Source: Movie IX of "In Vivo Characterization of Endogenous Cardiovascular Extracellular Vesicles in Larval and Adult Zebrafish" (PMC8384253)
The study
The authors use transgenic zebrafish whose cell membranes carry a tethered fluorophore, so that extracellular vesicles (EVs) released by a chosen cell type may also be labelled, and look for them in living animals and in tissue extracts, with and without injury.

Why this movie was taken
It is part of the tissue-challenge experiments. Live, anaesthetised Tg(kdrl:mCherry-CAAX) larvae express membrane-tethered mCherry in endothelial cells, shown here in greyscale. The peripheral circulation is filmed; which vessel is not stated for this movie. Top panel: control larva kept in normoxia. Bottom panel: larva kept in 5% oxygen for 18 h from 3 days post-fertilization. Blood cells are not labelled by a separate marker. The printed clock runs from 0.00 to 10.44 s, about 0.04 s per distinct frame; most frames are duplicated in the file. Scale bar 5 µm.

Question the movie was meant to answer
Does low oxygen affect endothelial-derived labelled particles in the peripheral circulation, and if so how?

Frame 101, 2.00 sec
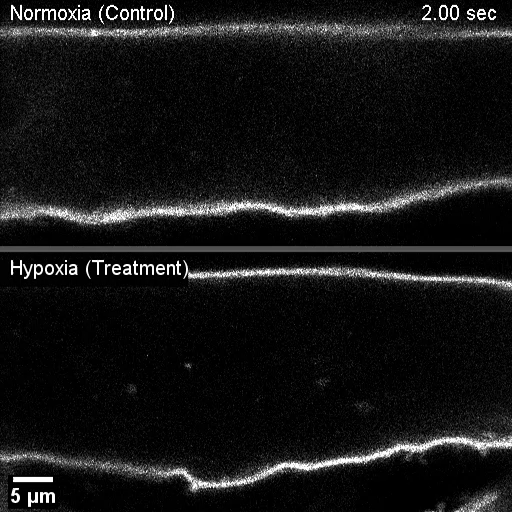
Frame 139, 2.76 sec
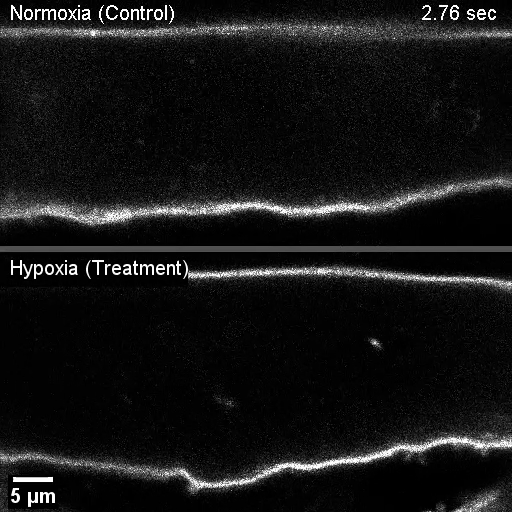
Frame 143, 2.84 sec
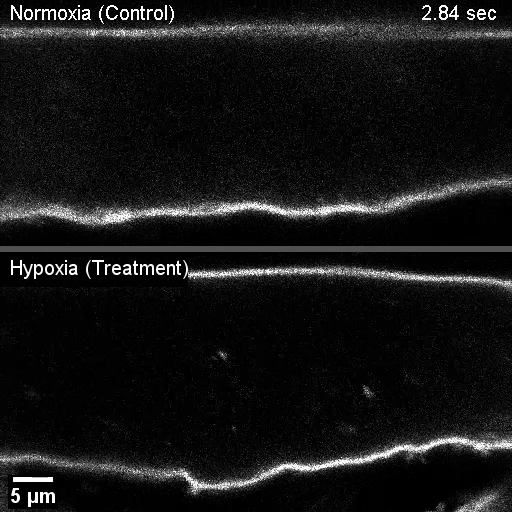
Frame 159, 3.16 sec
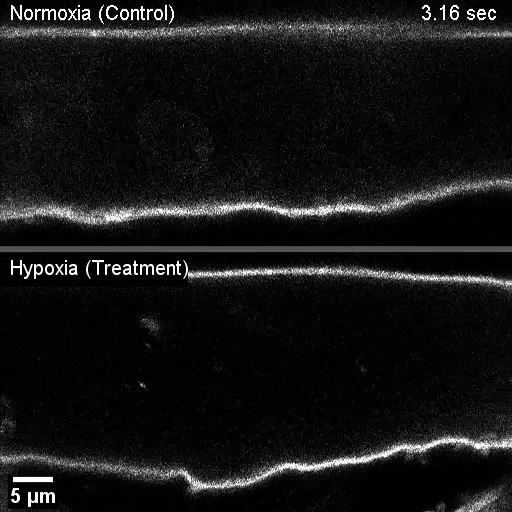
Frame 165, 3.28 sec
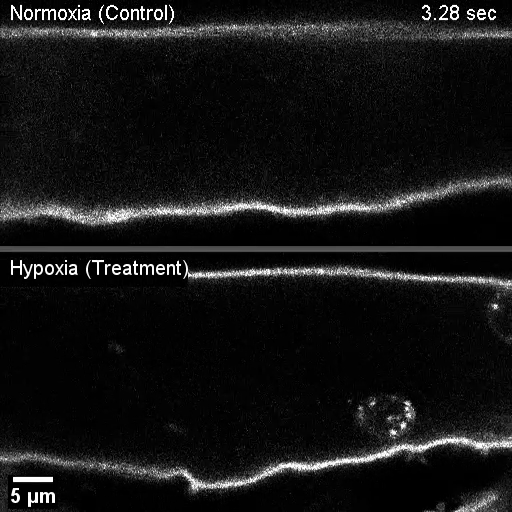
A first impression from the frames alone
Bright particle on a thin curved thread of labelled membrane, free in the blood. At frame 105 a compact bright dot has a curved thread about 6 µm long trailing upstream. Scan skew can tilt a moving object but is unlikely to draw a fine curved tail from a dot, and another particle in the same frame lacks one. The structure resembles a pulled membrane tether or a broken protrusion ending in a bulb. This would mean some labelled particles come from mechanically drawn strands rather than bud-sized vesicles. Its tail points both upstream and into faster blood, an orientation shear should quickly turn, so the strand may have only just formed or been released (inference).

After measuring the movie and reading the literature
A bright dot with a tail in blood
In the main artery of one living zebrafish larva, a single bright dot trailing a thin tail about 6 micrometres long was carried past in four successive frames, so at least one labelled object in the blood was strand-like rather than round; where it came from is unknown.

What cannot be decided comes first. No channel here shows unlabelled blood cells or marks the parent cell, so release, origin and freedom of the far end are untested, and the form was found in 0 of 2 other movies searched, one of them unsearchable in practice.

What is seen is narrower and firm. The endothelial reporter marks cell membrane, and the authors count bright dots carried along the aorta as endothelial vesicles. In one normoxic larva, one of those dots has a tail. Frames are all distinct at 0.02 s, and the object crosses in four successive frames, 104 to 107. In two of them the tail is clear, 6.2-6.3 um end to end and about ten times above noise. Scanning line by line could shift a tail of that rise by about 4 to 7 pixels, not 49. A few other faint short streaks are present in frame 104, but the oval cell in 105 has none.

Its pose changes. Traced elevation is 8, 15, 2 and 54 degrees, and traced length falls from about 6 to about 3 um in the last two frames. That does not by itself show a smooth turn. By eye, the fading tail continues beyond where the trace stopped, giving about 19 and 70 degrees and a tip that overtakes the bulb, as faster flow away from the wall would cause. I favour that reading but it is hand-read. It weakens the first reader's idea of recent release, since a tumbling strand can return to the same pose.

In the one hypoxic larva, a bulbless thread about 6.5 um long bends into an L and a hook over 469-471, and a shorter arc passes at 430-431. Cells partly in focus give similar arcs, so these two are weak support, and oxygen effects cannot be tested.

A detached protrusion, retraction fibre or adhesion tether would fit the length and flexibility: neutrophil tethers are 2-30 um long and bend easily, and detached ones are known as elongated neutrophil-derived structures. A tail held by an unseen cell, or a string from a dying or circulating labelled cell, fits too. Mechanical pulling from endothelium is one option among several.

The source paper does not report it in what I read. Its figure for this experiment shows both vessels without threads and plots counts only; its isolated 'tubule' vesicles are hundreds of nanometres. The finding is one real, unremarked object that resembles a known class. Brightfield with a leukocyte marker at this frame rate would test its source.

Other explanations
1) Tail still held by a blood cell not visible in this channel: about 20%, untested; needs brightfield. 2) Partly focused rim of a larger labelled cell: about 10% for the normoxic object, whose bulb is compact and bright; about 40% for the hypoxic hooks. For it: many thin segments in the gallery are cell rims and a large faint cell edge is visible in frame 104. 3) Scan skew or blur: <3%. Against it: bounds several-fold too small, and the oval cell in 105 has no tail. For it: a few other short faint streaks do appear in frame 104. 4) Chance alignment of two particles: <2%; a continuous line is visible in 104 and 105. 5) Origin rivals within the detached reading, all untested: leukocyte tether, retraction fibre, beaded apoptotic string, process of a labelled blood cell.

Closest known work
Nearest opened: PMC8448080 (passages), a review saying detached tethers of rolling neutrophils form elongated neutrophil-derived structures (Marki et al. 2021) and that EVs shed from protrusions, including under shear. Same: elongated membrane pieces from pulled strands. Left as new: only that one such shape is seen moving in a kdrl membrane-reporter fish aorta. The Marki paper itself (PMC7721910, cited) was not opened. PMC4928115 (opened, passages): neutrophil tethers 2-30 um long with very low bending modulus in a flow chamber; similar length and flexibility, but cell-attached and in vitro. PMC11496675 (opened): endothelial EV formation in vivo; only reference-list passages were returned, so whether it shows strands is unknown to me. PMC3496552 (abstract only): microvesicles along endothelial filopodia, in tissue. PMC9950420 (abstract only): migrasome swellings on retraction fibres, similar shape, not in blood.

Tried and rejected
Skew and blur as cause of the tail: rejected on magnitude. Frame duplication: wrong, so the event is four time points. Hypoxia dependence: not testable, one larva per condition. Automatic counting: first two detectors swamped by noise and rims; the refined one recovered 104, 105, 106, 469, 470, 471 but missed 107 and 472, and most of its 107 hits were rims or blobs, so no frequency is given. In Video IV its 22 hits were annotation marks and one cell. Automatic tail tracing failed to follow the faint tail in 106-107. 'Freshly released': not supported.

